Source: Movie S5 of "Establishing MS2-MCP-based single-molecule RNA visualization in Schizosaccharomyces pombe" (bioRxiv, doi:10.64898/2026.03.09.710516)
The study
The authors build and test tools for labelling RNA in living fission yeast (Schizosaccharomyces pombe). RNAs carry MS2 stem-loops, which are bound by MS2 coat protein (MCP) fused to the photostable green fluorescent protein tandem StayGold (tdSG).

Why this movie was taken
It tests the system on a second gene, the cyclin cdc13, whose mRNA is more abundant than that of the first gene tested. All cells express MCP-tdSG with a nuclear localization signal from the mad3 promoter. Cdc13 protein is tagged with superfolder GFP (sfGFPcp); earlier work found it enriched in the interphase nucleus. Both MCP-tdSG and Cdc13-sfGFPcp appear in the same green channel. Top panel: cdc13-sfGFPcp with 24 MS2 stem-loops in the 3'UTR. Bottom panel: control, cdc13-sfGFPcp without MS2. The first frame is brightfield; fluorescence frames are deconvolved widefield maximum intensity projections of Z-stacks taken every 5 s at 30 °C. Printed clock: 0 to 250 s. No scale bar.

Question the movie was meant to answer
How is the green signal distributed in cells with and without the MS2 stem-loops, and how does it behave over time?

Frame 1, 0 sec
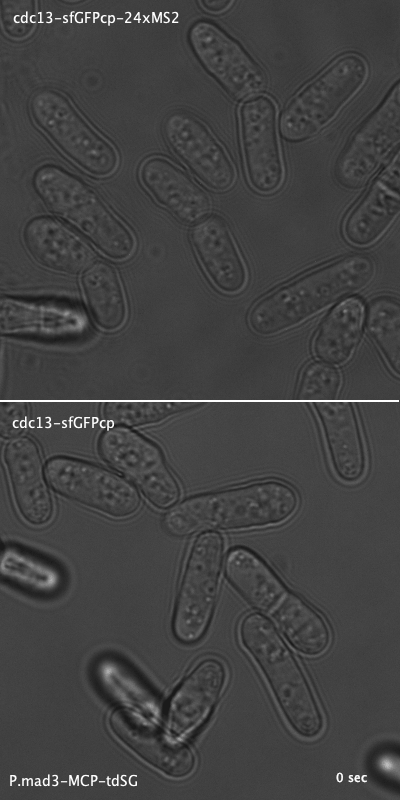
These fission yeast are growing and dividing out of step with one another, each cell making the B-type cyclin Cdc13 that drives Cdk1 toward mitosis. From other work, Cdc13 accumulates in the interphase nucleus and is destroyed as cells exit mitosis (PMC12440626), so the protein must be made anew each cycle from mRNA that is transcribed and exported to the cytoplasm.

In the tagged strain, each cdc13 mRNA carries 24 stem-loops in its 3'UTR. MCP-tdSG binds these as dimers, so one transcript can gather many fluorophores and should appear as a spot. The nuclear localization signal is meant to draw unbound MCP out of the cytoplasm; in this study's cells with the same MCP but no green Cdc13, however, MCP spreads almost evenly with little nuclear focus, so bright nuclei here should mainly report Cdc13. The control has both proteins but no loops, so spots seen only in the tagged strain would point to mRNA.

Brightfield reports cell state, not RNA. Most cells in both strains are intact rods of varied length with granular cytoplasm. A septum crosses one control cell and apparently one tagged cell at the field's edge, and short cells abutting end to end are probably recently divided sisters. The loops therefore cause no obvious shape defect. A few highly refractile cells in both fields are probably dead or lying out of focus.

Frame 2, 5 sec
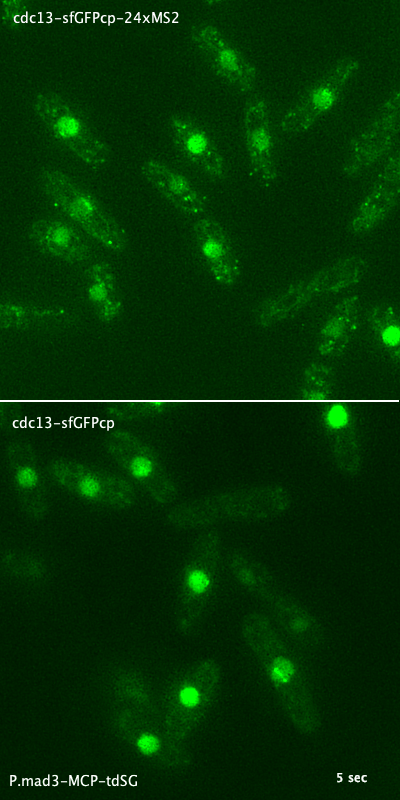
The tagged cells already hold exported cdc13 mRNA in the cytoplasm. The switch to fluorescence shows many discrete puncta scattered through their cytoplasm, toward both cell ends, while control cytoplasm is dim and nearly smooth. Since both strains make MCP-tdSG and Cdc13-sfGFPcp, the puncta depend on the loops and most likely are mRNAs carrying bound MCP. Whether each is a single transcript cannot be told from brightness here.

Most interphase-looking cells of both strains have bright nuclei, mainly from Cdc13. The septated control cell has only a faint nucleus in each half, as expected if Cdc13 was destroyed at mitotic exit. A long cell in each strain has no clear nuclear focus and has perhaps lost its Cdc13 late in mitosis.

One long cell in each strain already carries a short straight bar across its nucleus. The control has no loops, so its bar cannot be RNA; it is probably Cdc13 on an early mitotic spindle, which Cdc13 is known to bind (PMC12440626). Another control nucleus has a single dot on its edge, probably Cdc13 at the spindle pole body, where it is known to bind from late G2 (PMC12440626). Bright spots in or on nuclei therefore cannot be assigned to transcription sites.

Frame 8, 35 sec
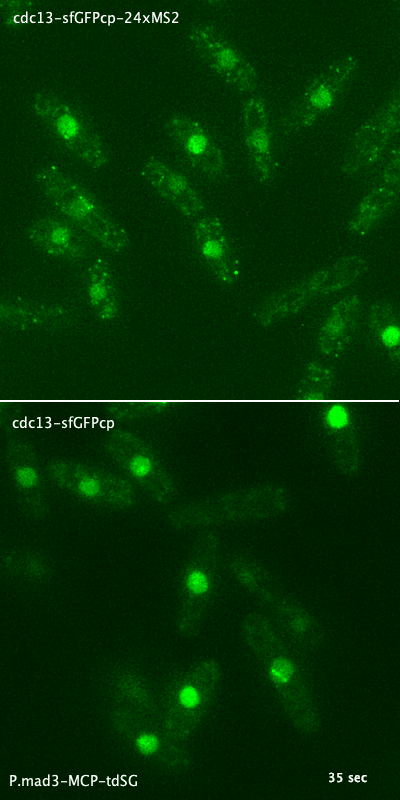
The cdc13 mRNAs are moving through the cytoplasm of the tagged cells: from one 5 s step to the next most puncta reappear in new places, while the nuclei stay put. Too few can be followed to measure a path, but the lack of a shared direction fits mostly diffusive motion, perhaps slowed by ribosomes and crowding. A few are more confined: one at the tip of a long tagged cell stays near the same spot from 20 to 35 s. Fast RNAs may blur during each Z-stack, so changes in spot number need not mean synthesis or decay. Control cytoplasm still lacks comparable mobile puncta, which strengthens the mRNA reading.

Cdc13 stays on the spindle in both mitotic cells: the short bar keeps its place in the control nucleus and in the tagged one. Neither bar has clearly lengthened, and neither nucleus has lost Cdc13 beyond the slight dimming that all nuclei share, which is probably bleaching. The dot on the edge of another control nucleus also stays put, as a spindle pole body would and a diffusing mRNA would not.

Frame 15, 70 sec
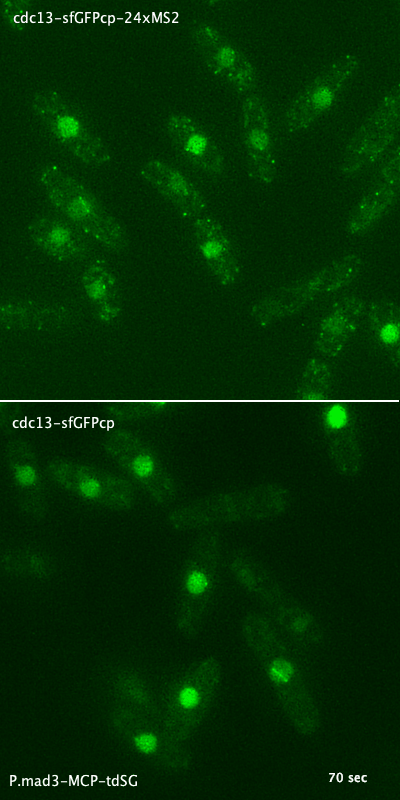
The tagged cells keep a standing pool of cdc13 mRNA in the cytoplasm, and individual transcripts keep changing position within it. In the tagged cell near the centre of the group, two bright puncta at one tip are no longer together there within about 10 s, while others appear around its nucleus. Such rapid turnover of positions fits diffusion in and out of focus better than stable anchoring at the tips.

The long tagged cell lacking a nuclear focus also carries a few mobile puncta. If it has indeed lost Cdc13, its mRNA outlasts the protein, as expected when the anaphase-promoting complex triggers cyclin proteolysis without requiring message loss.

Cdc13 remains on a short bar in both mitotic nuclei, and the tagged bar is as distinct at 55–75 s as the control one. All nuclei have dimmed by roughly a fifth since the start; the mitotic nuclei dim no faster than their interphase neighbours, so bleaching explains it and Cdc13 destruction has not visibly begun. Both cells are therefore probably in metaphase or earlier. Control cytoplasm still shows no comparable puncta.

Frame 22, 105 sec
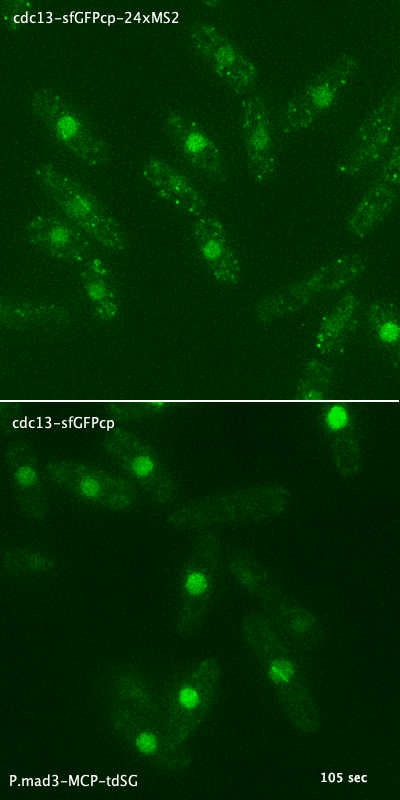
Both mitotic cells still hold Cdc13 on the spindle, and in the tagged one cdc13 mRNA keeps moving around it. A short bar crosses both nuclei through this interval, and once the bleaching shared by all nuclei is allowed for, the tagged nucleus has lost nothing and the control nucleus hardly anything. Both cells are thus probably before anaphase. The tagged message seems able to make Cdc13 that reaches the spindle.

In the central tagged cell, several puncta gather near the end facing its neighbour at 75 s, but only about half as many remain by 80 s. This looks like a chance encounter of diffusing mRNAs rather than a stable RNA granule. One mRNA behaves differently: in the cell above, a bright punctum close to the nucleus hardly moves from 95 to 105 s, as if bound.

Tagged nuclei generally stand out less from their cytoplasm than control nuclei do, though the strains overlap. The cytoplasm is about equally bright in both, so the difference lies in the nuclei: the tagged cells here have less nuclear Cdc13, either because more are short and early in the cycle or because the loops lower expression.

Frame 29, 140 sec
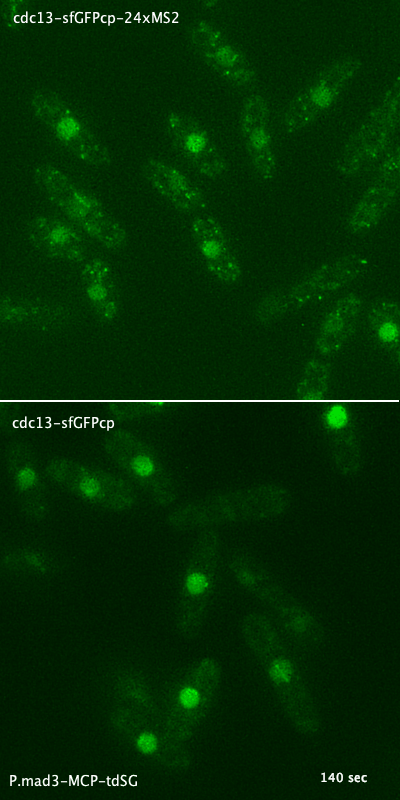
The control mitotic cell has probably begun to destroy its Cdc13. All nuclei in both strains are dimming together, interphase ones to roughly 60–70% of their starting signal by 140 s, which fits bleaching because these cells are not synchronous. The control mitotic nucleus is now falling faster: from about 115 s it drops below every interphase neighbour, to about 80% of what bleaching alone would leave. The likely cause is the anaphase-promoting complex starting Cdc13 proteolysis. The bar turns within the nucleus by some 15° and is about a fifth longer in projection than at the start, far short of anaphase B elongation. Fission yeast spindles change length little through metaphase and anaphase A (PMC6391065), so destruction before elongation is no contradiction.

The tagged mitotic nucleus keeps its bar and still follows its neighbours.

The cdc13 mRNAs remain mobile and spread along the tagged cells; in the central cell no end holds a lasting excess. Fewer puncta stand out than at the start, in interphase cells too, so bleaching of the faintest is likelier than message decay. In the cell above, one punctum beside the nucleus stays in place until 125 s, about 30 s in all. The long tagged cell without a nuclear focus still carries puncta, including a bright one at its tip, and shows no return of Cdc13.

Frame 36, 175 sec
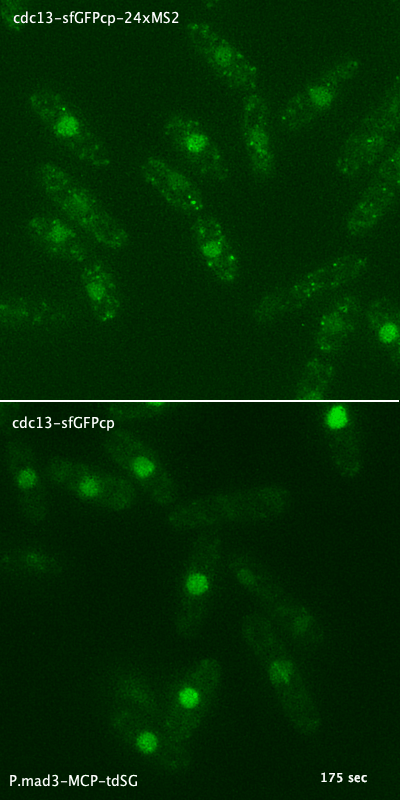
Both mitotic cells are now losing Cdc13. The control nucleus, which went first, is down by 175 s to roughly 60% of what bleaching alone would leave, and the tagged nucleus, which still matched its neighbours at 140 s, falls to roughly two thirds. Both bars fade with the nuclear signal; the tagged one is patchy from about 155 s, with a last clear streak near 165–175 s. Interphase nuclei alongside change little more than bleaching predicts, so cyclin proteolysis by the anaphase-promoting complex is the likely cause. Neither spindle has made the large elongation of anaphase B.

The tagged cells still hold their cdc13 mRNA as a mobile cytoplasmic pool, the mitotic cell included, but not all puncta roam equally. In the tagged cell with a bright nucleus at the far side of the group, a punctum recurs just beside the nucleus in almost every frame of the interval, shifting only slightly, while others reappear elsewhere every 5 s. This is probably one mRNA slowed by binding, perhaps to ribosomes on the nuclear envelope/ER, though successive molecules could mimic it.

Control cytoplasm still lacks mobile puncta. The dot on one control nucleus's edge is still there, as expected for Cdc13 at the spindle pole body, showing that spots touching nuclei need not be RNA.

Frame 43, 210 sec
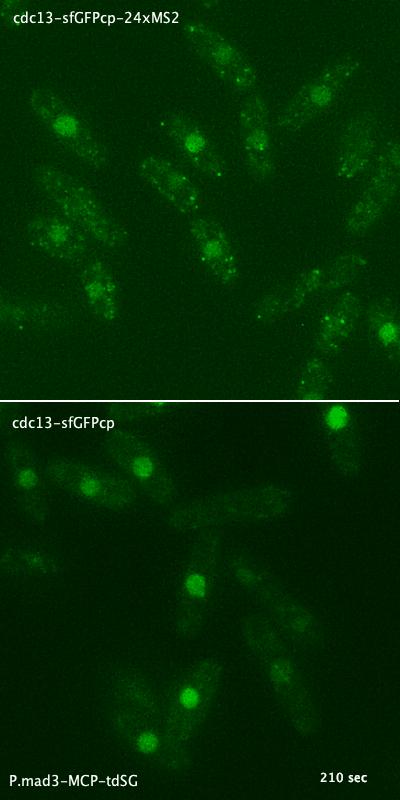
Both mitotic cells continue to destroy Cdc13. Between 180 and 210 s the tagged nucleus falls from about 60% to a third of what bleaching alone would leave, and by the end no compact nucleus stands out. The control nucleus falls from about 55% to 40% over the same time, its bar now faint. Neighbouring interphase nuclei persist, so neither bleaching nor a focus shift of the field explains it. Unbound MCP is barely nuclear in this study's cells without green Cdc13, so MCP leaving the nucleus could add little. In other work Cdc13 is degraded at the metaphase-to-anaphase transition (PMC12440626), which fits. The tagged cell still carries cytoplasmic puncta, so its cdc13 mRNA is not lost with the protein.

Some mRNAs elsewhere look confined: a punctum recurs near one tip of a tagged cell from about 185 to 210 s, and one at the edge of the central cell's nucleus keeps its place from 185 s. Binding or crowding could slow them, though successive molecules could look similar. Most puncta still change position every 5 s.

One tagged cell at the field's edge shifts as a whole between about 195 and 205 s, its far half going dark while the near half keeps its puncta. The cell probably tilted out of focus; this is not loss of mRNA.

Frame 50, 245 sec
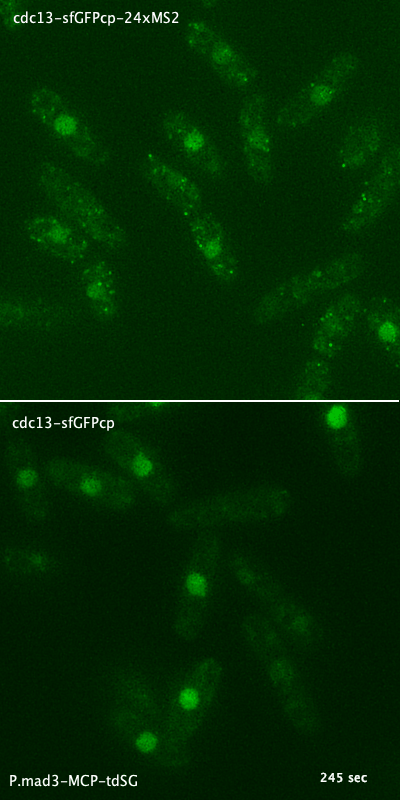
Cdc13 destruction is nearly complete in the tagged mitotic cell and far advanced in the control one. By 245 s the tagged nucleus keeps only about a fifth of what bleaching alone would leave and the control nucleus about 30%; the control bar is patchy from about 215 s and unrecognisable by 240 s. Interphase nuclei around them have only bleached, to roughly half their starting signal. The tagged cell took about 80 s to fall from near full to a quarter, while the control cell, which started earlier, declined more slowly. With the bars gone, nothing bright is left to show whether the spindles now elongate.

The tagged cell's cytoplasm keeps mobile puncta. Their visible number has fallen since the start by about the same fraction as in interphase cells, so cdc13 mRNA outlasts the protein with no sign of coupled message loss over this interval.

In the central tagged cell, one punctum stays at the edge of the nucleus through most of the interval and another recurs at the tip away from its neighbour until 245 s, while other puncta rearrange every few seconds. These mRNAs are probably held by binding or crowding, though successive molecules remain possible. Control cytoplasm still lacks comparable puncta, supporting loop-bound cdc13 mRNA as their source.

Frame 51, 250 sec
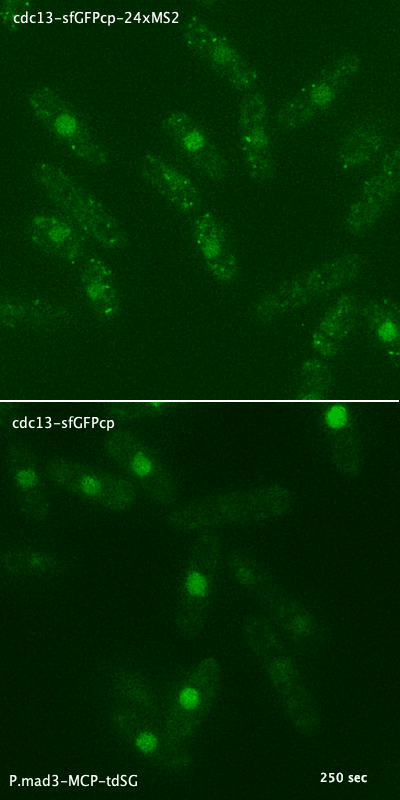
The tagged cells end the movie with their cdc13 mRNA still dispersed and mobile, while the nuclei hold their positions and brightness over this 5 s step. In the central cell, the bright punctum at the tip away from its neighbour is no longer distinct, so that confinement was temporary, but the one at the edge of its nucleus is still close to its place. In the neighbouring cell, a punctum beside the nucleus barely shifts while the one at its far tip disappears from its place. The same cytoplasm therefore seems to hold slow and fast mRNAs, probably depending on binding or local crowding, though one step cannot prove identity. A few puncta look elongated, perhaps from movement during the Z-stack or two nearby mRNAs.

Both mitotic cells end with most of their nuclear Cdc13 gone and no bar left, so they have very probably passed the point where the anaphase-promoting complex destroys the cyclin, although chromosome separation is not visible here. Interphase control nuclei keep their Cdc13, dimmed by bleaching, but control cytoplasm still lacks comparable puncta: across the movie, the mobile cytoplasmic spots depend on the loops, whereas nuclear signal mainly reports Cdc13 and cannot report RNA.

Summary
Fission yeast make the cyclin Cdc13 anew each cycle and destroy it at mitotic exit. In tagged cells, MCP-tdSG marks cdc13 mRNA through its 3'UTR loops. From the first fluorescence frame (5 s) to 250 s, these cells held many cytoplasmic puncta, roughly twenty times denser than in control cytoplasm, and most changed position every 5 s without a shared direction, as expected for largely diffusing mRNAs. Some stayed near a tip or nucleus for 30–60 s, probably confined, though identity between frames is unproven. Detectable puncta fell by about 40%, in interphase and mitotic cells alike, probably by bleaching.

Nuclei mainly report Cdc13, and interphase nuclei bleached to roughly half. One cell per strain carried a short bar from 5 s, probably Cdc13 on a pre-anaphase spindle. Both then lost nuclear Cdc13 faster than bleaching: the control from about 115 s, the tagged cell from about 150 s, ending at about 27% and 15% of the bleaching-corrected level. The bars faded away without large elongation. The tagged cell kept its puncta.

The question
With the loops, green signal is divided between nuclei and many mobile cytoplasmic puncta; without them, it is mainly nuclear over a dim, smooth cytoplasm. Frames at 35, 140, 210 and 250 s show this difference, and consecutive 5 s frames show the movement. The movie therefore answers the distribution question clearly: mobile cytoplasmic puncta depend on the loops and most likely are cdc13 mRNAs. It answers behaviour over time partly. The mRNA pool persists for about four minutes, but 5 s intervals and projection prevent reliable tracking. Transcript number per punctum, transcription sites and RNA turnover remain unresolved, and Cdc13 obscures nuclear RNA.

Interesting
1. cdc13 mRNA outlasts its protein: while the tagged mitotic nucleus loses most of its Cdc13 (150–250 s), the cell's puncta decline no more than in interphase cells. Cyclin loss may need proteolysis without message loss. Confidence is moderate to high for the loss of Cdc13, since MCP without green Cdc13 is barely nuclear and the loop-free cell does the same, but only one tagged cell shows it. Test with Cdc13 in a second colour, a spindle marker and single-molecule FISH through mitosis.

2. Some mRNAs seem confined near nuclei or tips (beside one nucleus, 135–185 s; at the edge of the central cell's nucleus, 185–245 s). They may be bound to ribosomes, ER or other structures. Confidence is moderate that they are slow and low in the cause, because successive molecules could look alike and Cdc13 at a spindle pole body also makes a fixed dot, as on one control nucleus. Test with faster 3D tracking, ER and pole-body markers and translation inhibitors.

3. Tagged nuclei stand out less from their cytoplasm than control nuclei do, from the first frames on. The cytoplasm is about equally bright, so the tagged nuclei hold less Cdc13: either more of these cells are early in the cycle, or the loops lower expression. Confidence in the difference is moderate, in either cause low. Test by measuring Cdc13 by immunoblot, or by imaging without MCP in cells matched for length, in both strains.

